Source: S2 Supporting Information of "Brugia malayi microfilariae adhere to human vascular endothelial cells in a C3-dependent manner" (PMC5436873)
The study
Microfilariae (Mf, first-stage larvae) of this filarial worm live in blood and collect in lung capillaries for part of each day. The authors put Mf with cultured human umbilical vein endothelial cells (HUVEC) and test whether and when they attach, in static culture and under flow.

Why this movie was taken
By its caption, it shows B. malayi Mf with a HUVEC monolayer in medium with 10% human serum at a flow rate of 0.1 dyne/cm2, the slow setting (the other is 1.0). Flow assays used a microfluidic channel and 10,000 Mf/ml. Single greyscale panel, no fluorescent marker, no printed labels, clock or scale bar; frame interval and flow direction not given. Unsure: the crowded field of worms looks more like one of the paper's static co-cultures (24 h, phase contrast, 10x), so file and caption may be mismatched; worm species, cell type and flow are then not certain.

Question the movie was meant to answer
How do the Mf behave at the cell layer in this condition, and do any attach?

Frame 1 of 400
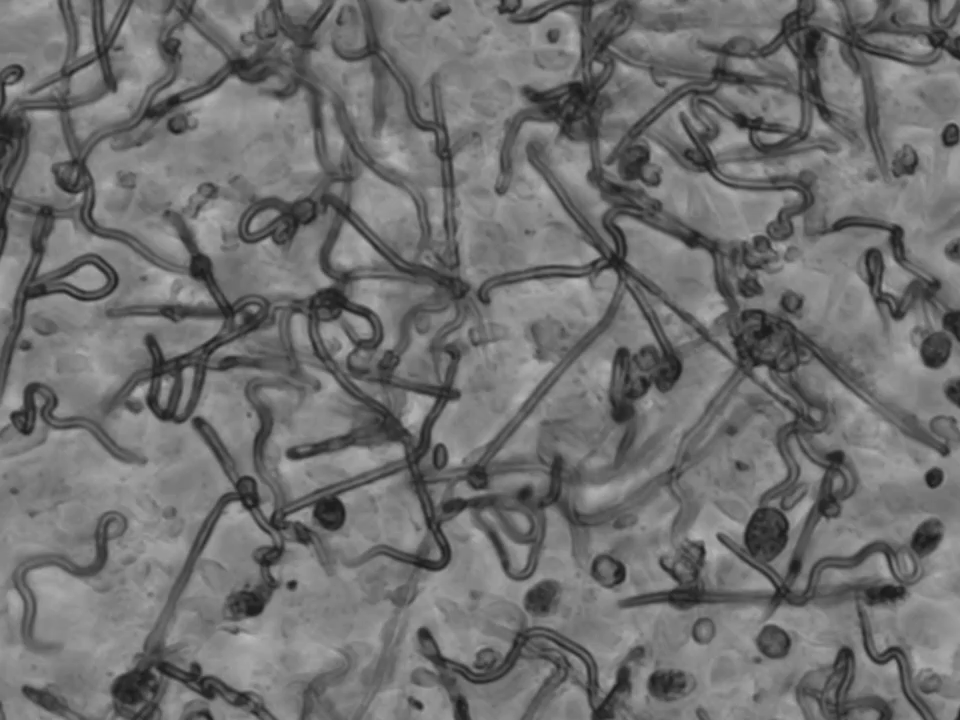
This system pairs a parasite with the vessel lining it meets in the host. Brugia microfilariae are threadlike larvae enclosed in a loose sheath, and they thrash by contracting longitudinal muscles on alternate sides against a pressurised body. In the host they circulate in blood but collect in lung capillaries for part of the day, so they may need a way to hold onto endothelium against flow. Here HUVEC stand in for that endothelium, and the human serum supplies proteins, complement among them, that could coat the worm surface and bridge it to a cell. The test is whether a worm stays anchored while its muscles, or shear, pull on it.

At the start, many larvae lie over a faint mosaic of flattened cells, probably the endothelial monolayer. Some are straight, others looped or tightly coiled, as expected of flexible, actively bending worms. Several converge on shared points, often beside dark clumps, suggesting entanglement or worm-to-worm adhesion as well as possible cell binding. The rounded, granular bodies are probably detached cells or carry-over from the worm harvest. The worms share no common orientation, so nothing here shows flow aligning them. One still cannot separate attachment from resting contact; that requires seeing which body parts stay fixed as the rest moves.

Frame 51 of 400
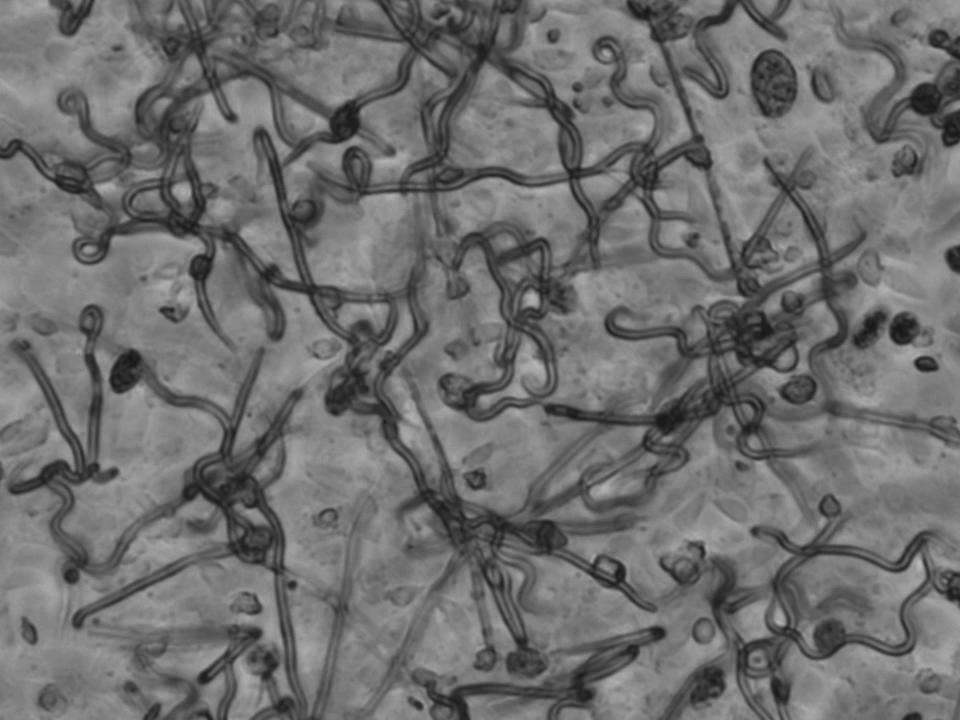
The larvae are alive and bending hard while the medium carries them all one way. Single larvae, tangles and loose granular cells share one heading, the larvae covering about a sixtieth of the field's height per frame. Most of the starting larvae have therefore left and new ones have entered by the end, so a vanished knot has often drifted out rather than come undone. Small rounded cells and a pale lobed clump keep their exact places, so fluid is moving over a still cell layer, by slow perfusion or convection. Loose cells travel at unequal speeds, mostly slower than the larvae, probably because they sit lower in the flow. The larvae do not align with it; their muscles override it.

One larva behaves differently. It is long and straight, never bends, and rests its upstream end beside the clump, creeping about a tenth of the field's height while the others cross more than half. It is probably dead or failing and snagged there, though adhesion is possible. A large granular cell also stalls against the clump for several frames, then passes over it, so an obstacle alone can hold things back.

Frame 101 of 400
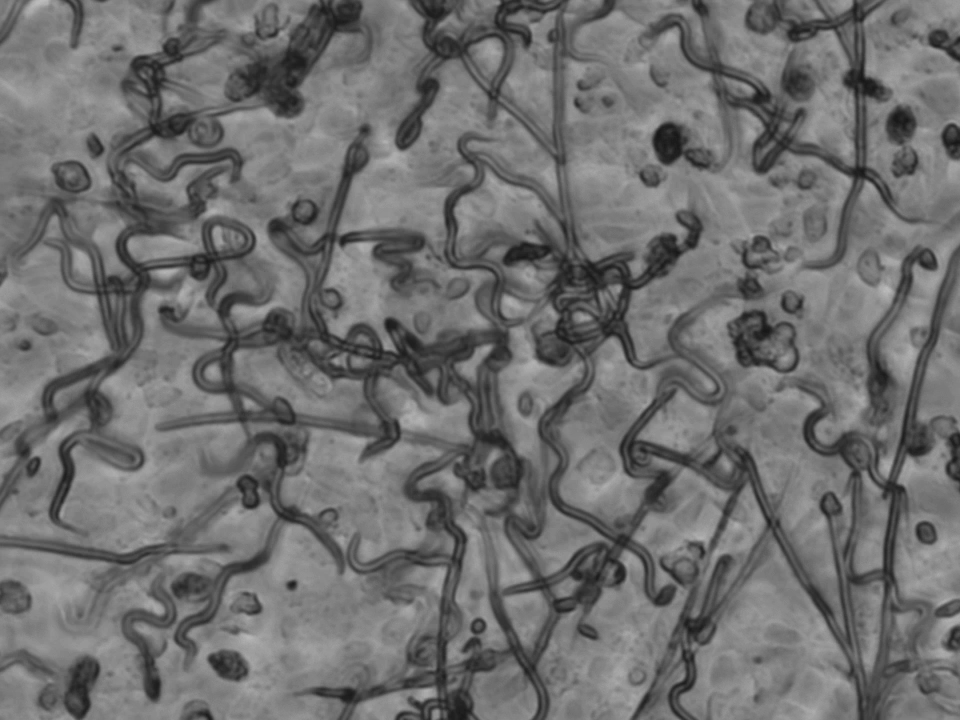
The medium keeps carrying larvae and loose cells downstream at the same steady pace, and a few contacts with the fixed layer briefly resist it. The stiff, straight larva that lay beside the clump slides free early and then leaves about as fast as the others, so the clump had been holding it back. The pale, lobed clump is crowded by tangles, largely cleared, crowded again and then left bare, without moving. This fits passing worms snagging on a fixed obstacle, with weak adhesion still possible.

Another larva stretches out straight with its upstream end at a fixed rounded cell and keeps that end there for about eight frames while neighbours are swept by. A brief end attachment is likely, though a snag could look the same. A coiling tangle then arrives from upstream, packs around that larva within a few frames, and travels on as a dense knot for about a third of the field's height, so knots can build quickly and move intact.

Some rounded cells stay exactly in place and are probably stuck to the monolayer. The darker granular cells drift downstream; they could be host cells carried over from the harvest.

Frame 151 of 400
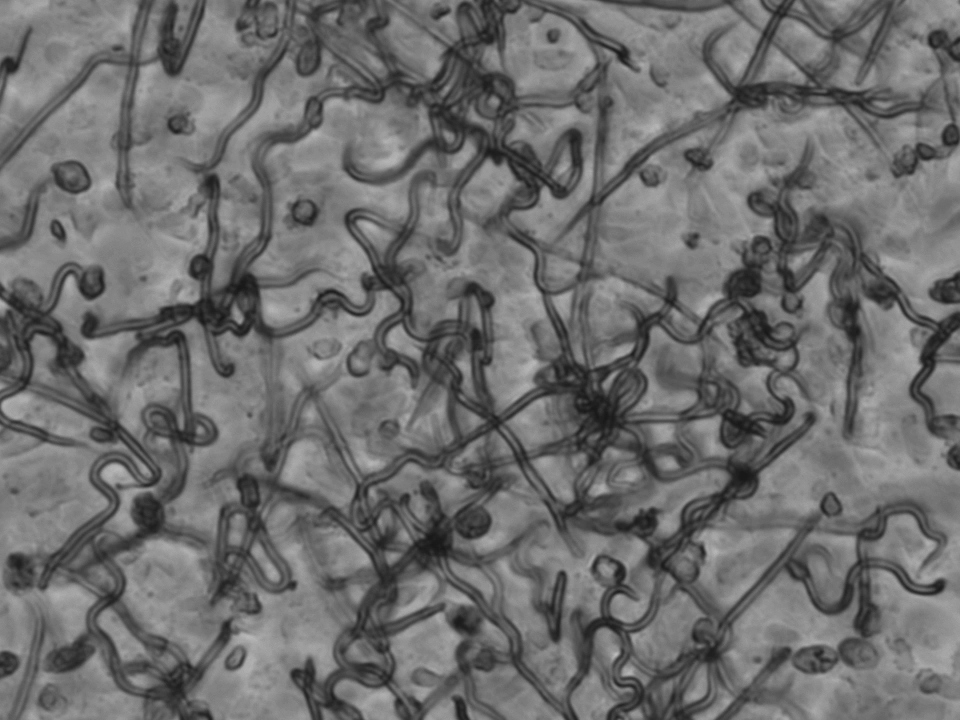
One larva now holds on by an end, the best sign of attachment so far. Its tapered upstream end stays at one spot on the cell layer, beside the dumbbell-shaped cell, for about twenty frames. Its forward part stands folded downstream in a hairpin, swinging and tangling with worms that pass, while other larvae are carried about a third of the field's height. A fixed end with a free, bending body is what end-on binding should look like, although the surface it grips cannot be resolved and a snag on debris remains possible. The hold ends when a passing tangle covers the spot; the held body is not seen there afterwards.

The medium otherwise carries everything the same way. The knot from the last note drifts out of the field. A star-shaped hub gathers upstream around dark clumps, then travels more than a quarter of the field's height to reach the middle by the end, its larvae radiating and still bending. It is held together by worms and perhaps trapped cells, and is not fixed to endothelium. Worms crowd the lobed clump, clear most of it and drape over it again without moving it, and several rounded cells keep their places.

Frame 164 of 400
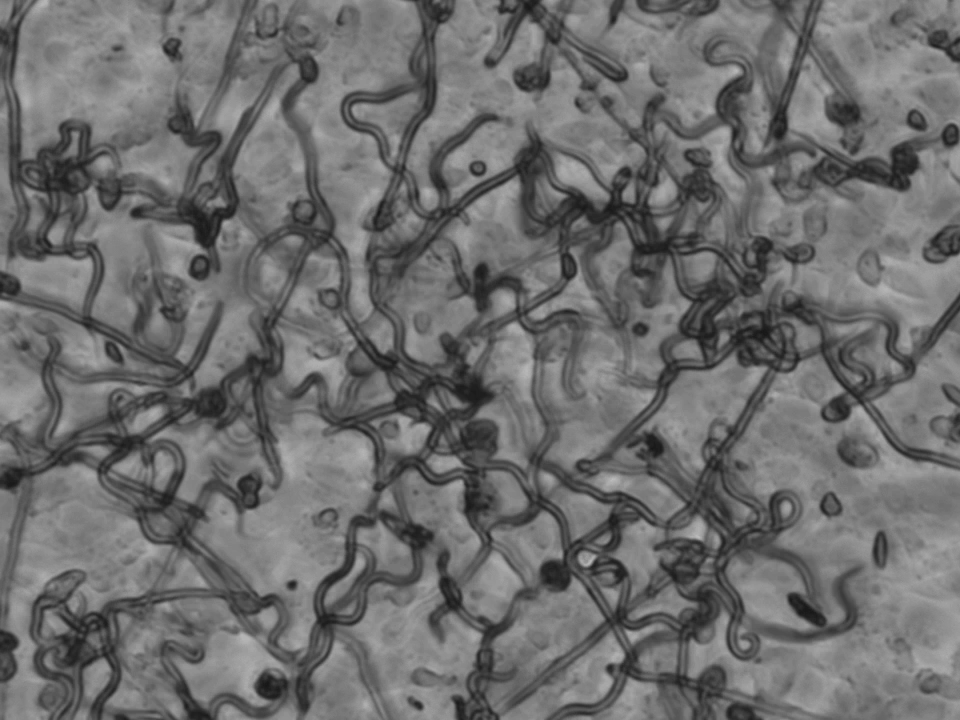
The medium goes on carrying the co-culture one way, and the tangles travel with it. Loose granular cells across the field share a single heading, while other rounded cells, marks on the monolayer and the pale lobed clump stay exactly in place. Stirring by worms could not give every loose cell the same direction, so slow medium flow is the likely cause, though convection could also do it. The cells move at different speeds, some several times faster than others, probably because they sit at different heights in the fluid or roll along the layer.

The star-shaped hub loosens into a looser web as it is carried downstream, and a second tangle with dark cells beside it follows more slowly, so neither is anchored to endothelium. The worms still bend in all directions, their muscles overriding any aligning force. No end now holds its place beside the dumbbell-shaped cell, so the earlier hold has not been renewed. Several larvae coil over the fixed clump again, which fits reversible snagging or weak holding as tangles pass.

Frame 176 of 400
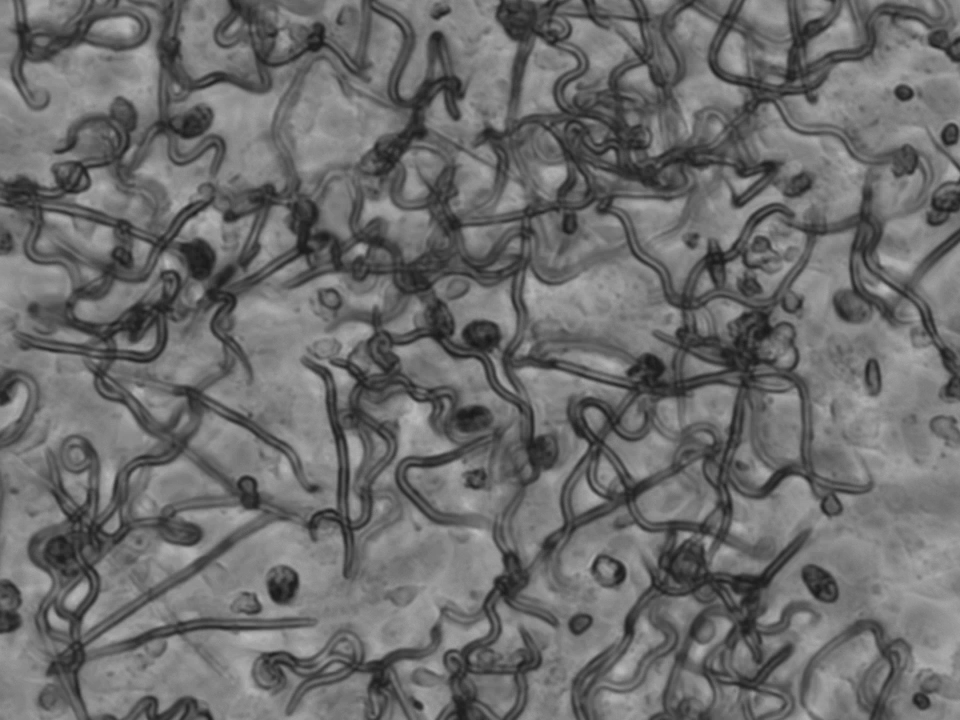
Medium motion keeps carrying the culture one way, and this interval strengthens the case for it. A slender loose cell with almost no worm contact glides steadily about a quarter of the field's height, which stirring by worms would hardly produce. Larger granular cells follow at different, mostly lower speeds, probably because worms hold them or they travel in slower fluid near the monolayer. The rod-shaped cell from the last note lags most and turns to show a broad, granular face, so it is probably a flattened cell first seen edge-on, now tumbling. Slow perfusion or convection both remain possible.

The central hub disperses as its worms and trapped cells move downstream, while another knot of larvae drifts intact with its arms still bending. Worm-to-worm entanglement therefore persists without anchorage to endothelium. Several rounded cells and the lobed clump stay put. Larvae clear most of the clump and then knot against its edge, again suggesting brief snagging or weak adhesion rather than lasting attachment.

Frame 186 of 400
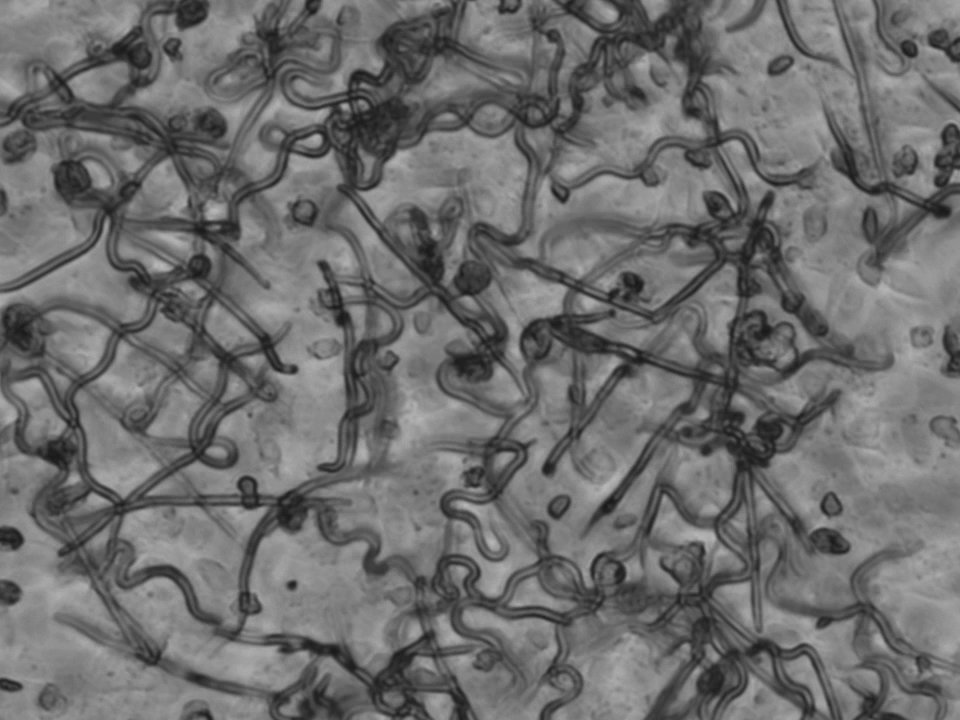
The medium still carries loose cells the same way, most clearly the slender one, which covers about another fifth of the field's height with little worm contact. Granular cells touching worms follow more slowly and unequally, while several rounded cells and the lobed clump stay put. That again fits slow perfusion or convection, with worm contact or slower fluid near the monolayer holding some cells back.

Larvae that were knotted against the clump come off and shift downstream, leaving most of it exposed. A second knot travels up to its near side with its arms still radiating, so crowding there may partly reflect tangles drifting past as well as adhesion.

One larva's end meets a small dark cell early and stays with it as the body changes shape, the cell creeping only slightly. Worm-to-cell sticking is likely here, though chance contact is possible. Elsewhere, larvae compact into a dense new knot and their bodies interlace beside it, building entanglement without visible anchorage to endothelium.

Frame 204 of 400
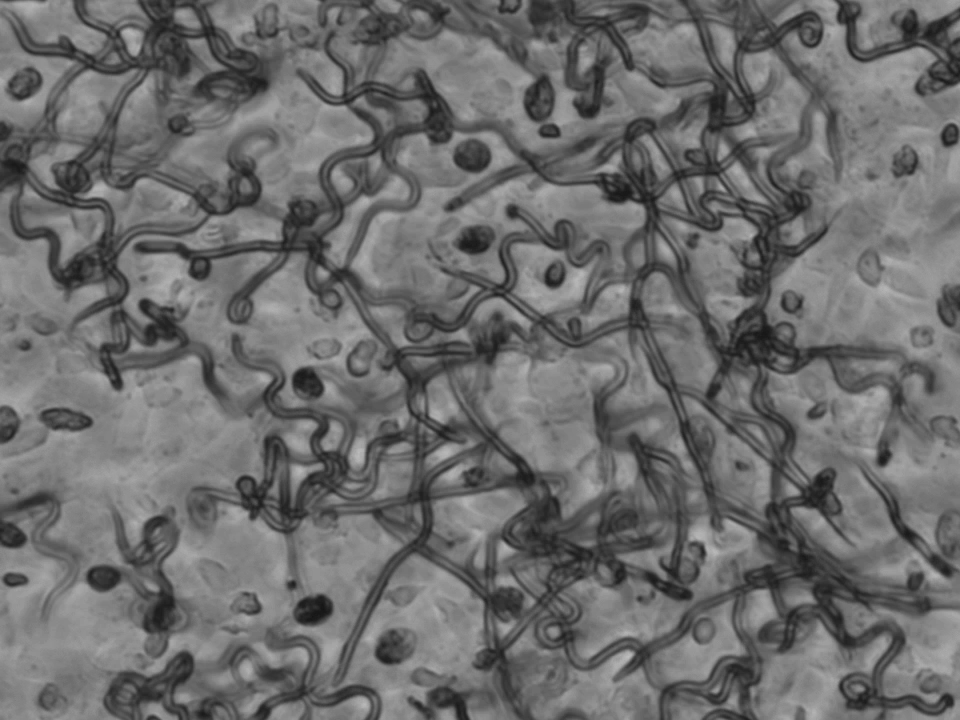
The medium keeps carrying loose cells one way, and their different speeds now look more like a matter of depth than of worm contact. A small teardrop-shaped cell travels about a third of the field's height at a fairly even pace, while a round granular cell covers about half that distance and stays slow once larvae leave it. Other granular cells entering with little worm contact are also slower, which weakens my suggestion that worms hold them back. Cells near the monolayer probably lag in slower fluid; perfusion or convection could drive this.

The knot that had reached the lobed clump drifts onto it, packs densely, then stretches out past it as other larvae drape the clump by the end. The clump, a bowl-shaped cell and several rounded cells stay put as worms cover, leave and cross them. Larvae therefore probably snag briefly as tangles pass, although weak adhesion remains possible. They still bend vigorously in all directions, and none shows a body part lastingly pinned to endothelium.

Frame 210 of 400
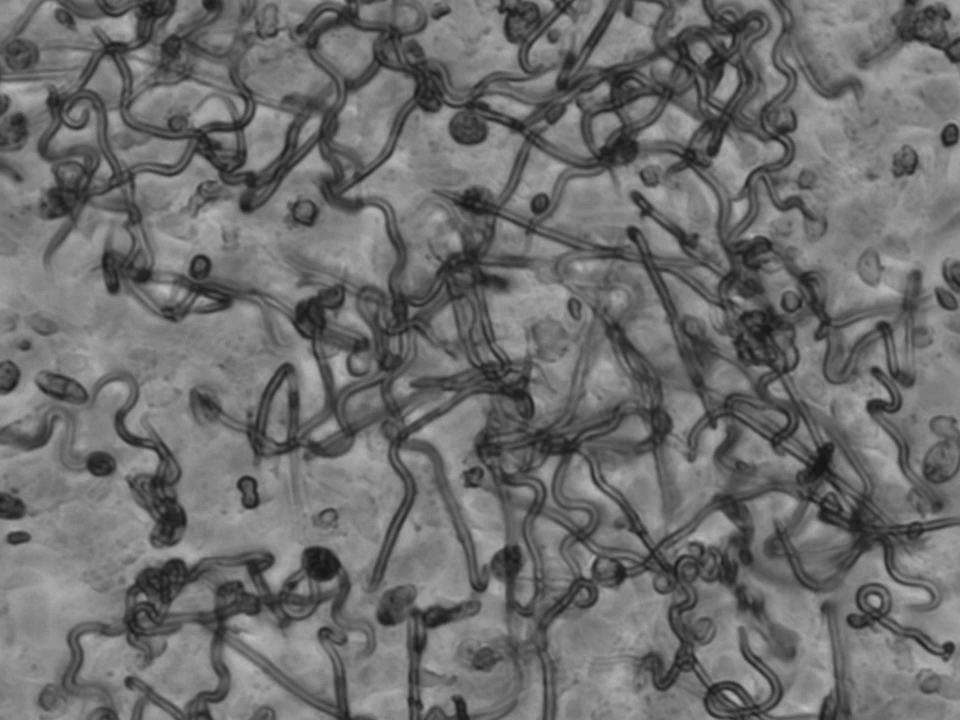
The medium keeps carrying cells and larvae one way, and larval contact again proves too weak or too brief to hold most of them. A tangle that covered a small rounded cell moves off and loosens, leaving that cell exactly in place: the cell is fixed to the monolayer, but the worms were not. A curling larva brings its end onto the small teardrop-shaped cell, then separates within a few frames while the cell drifts on, so touching does not reliably mean sticking.

Several larvae wrap around a dark granular cell as both travel downstream. The cell keeps roughly its earlier pace, so it is probably caught in a moving tangle rather than anchored. Cells with little worm contact still differ in speed, again fitting different heights in slow perfusion or convection. The lobed and bowl-shaped bodies stay put among passing worms. Vigorous bending continues, with no body part clearly pinned to endothelium.

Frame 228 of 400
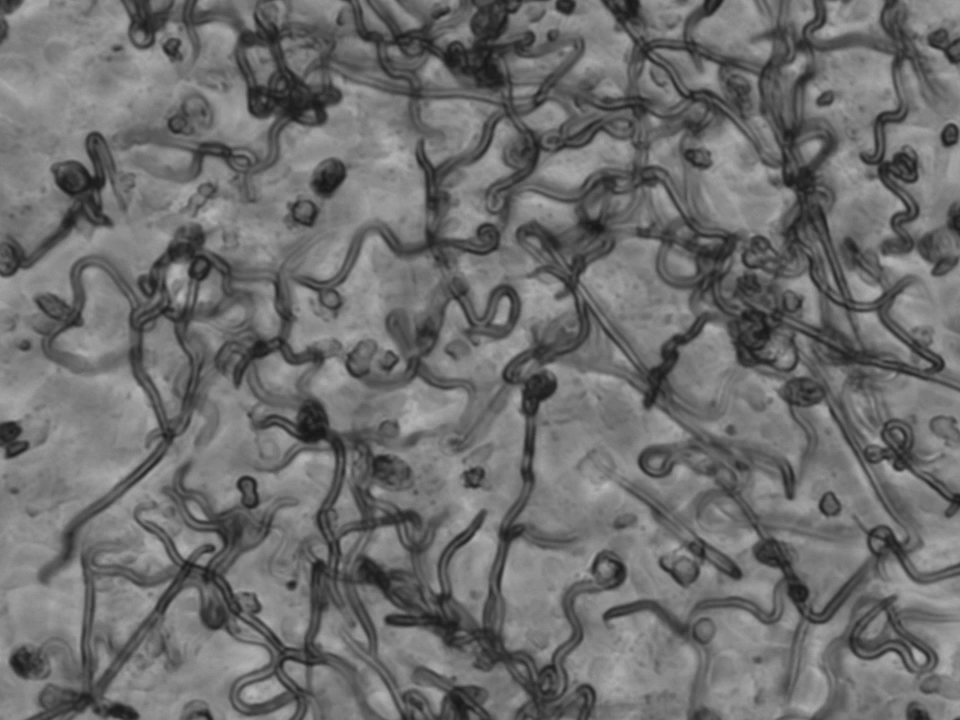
The fixed cells and the moving tangles now separate clearly, again suggesting that worms hold each other better than they hold the monolayer. A knot of larvae reaches the rounded cell exposed earlier, packs densely over it, then travels on and leaves it exactly in place. A dark granular cell emerges from the knot's trailing side and drifts after it, so knots probably trap loose cells and later release them. The central web thins as its worms disperse; the lobed clump stays put with larvae tangled on it.

A nearly straight larva's end meets a dark granular cell, and both move downstream together. Sheath-to-cell adhesion could explain this, though a second coiled worm may be holding the cell. At the very end, another larva's tip lies on a fixed cell, a possible anchor only if it persists. A small loose cell travels nearly twice as fast as a large granular one, fitting different depths in slow flow or convection.

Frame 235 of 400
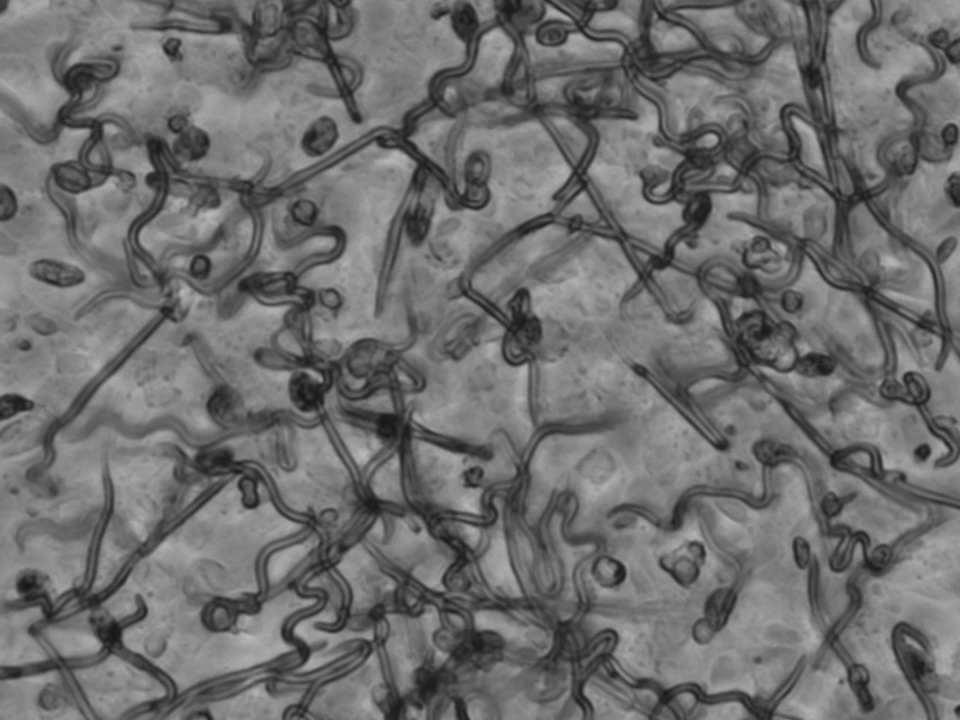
The medium carries loose cells the same way, and larvae still hold these cells better than the fixed layer. The possible anchor from the last note fails: that larva's tip leaves its rounded cell, which stays bare in exactly the same place. Another larva end or curl touches a second fixed cell for a few frames, then clears it.

By contrast, the larva joined by its end to a drifting granular cell keeps that contact throughout, although its body goes from nearly straight to sharply curved. This favours worm-to-cell adhesion over chance contact, but larvae looped beside the cell by the end could also trap it.

A second granular cell has several larvae radiating from it. It creeps downstream more slowly than a free cell and sheds some of them by the end, while at least one stays joined. If these are leukocytes, serum-coated sheaths might explain the sticking; nothing here tests that.

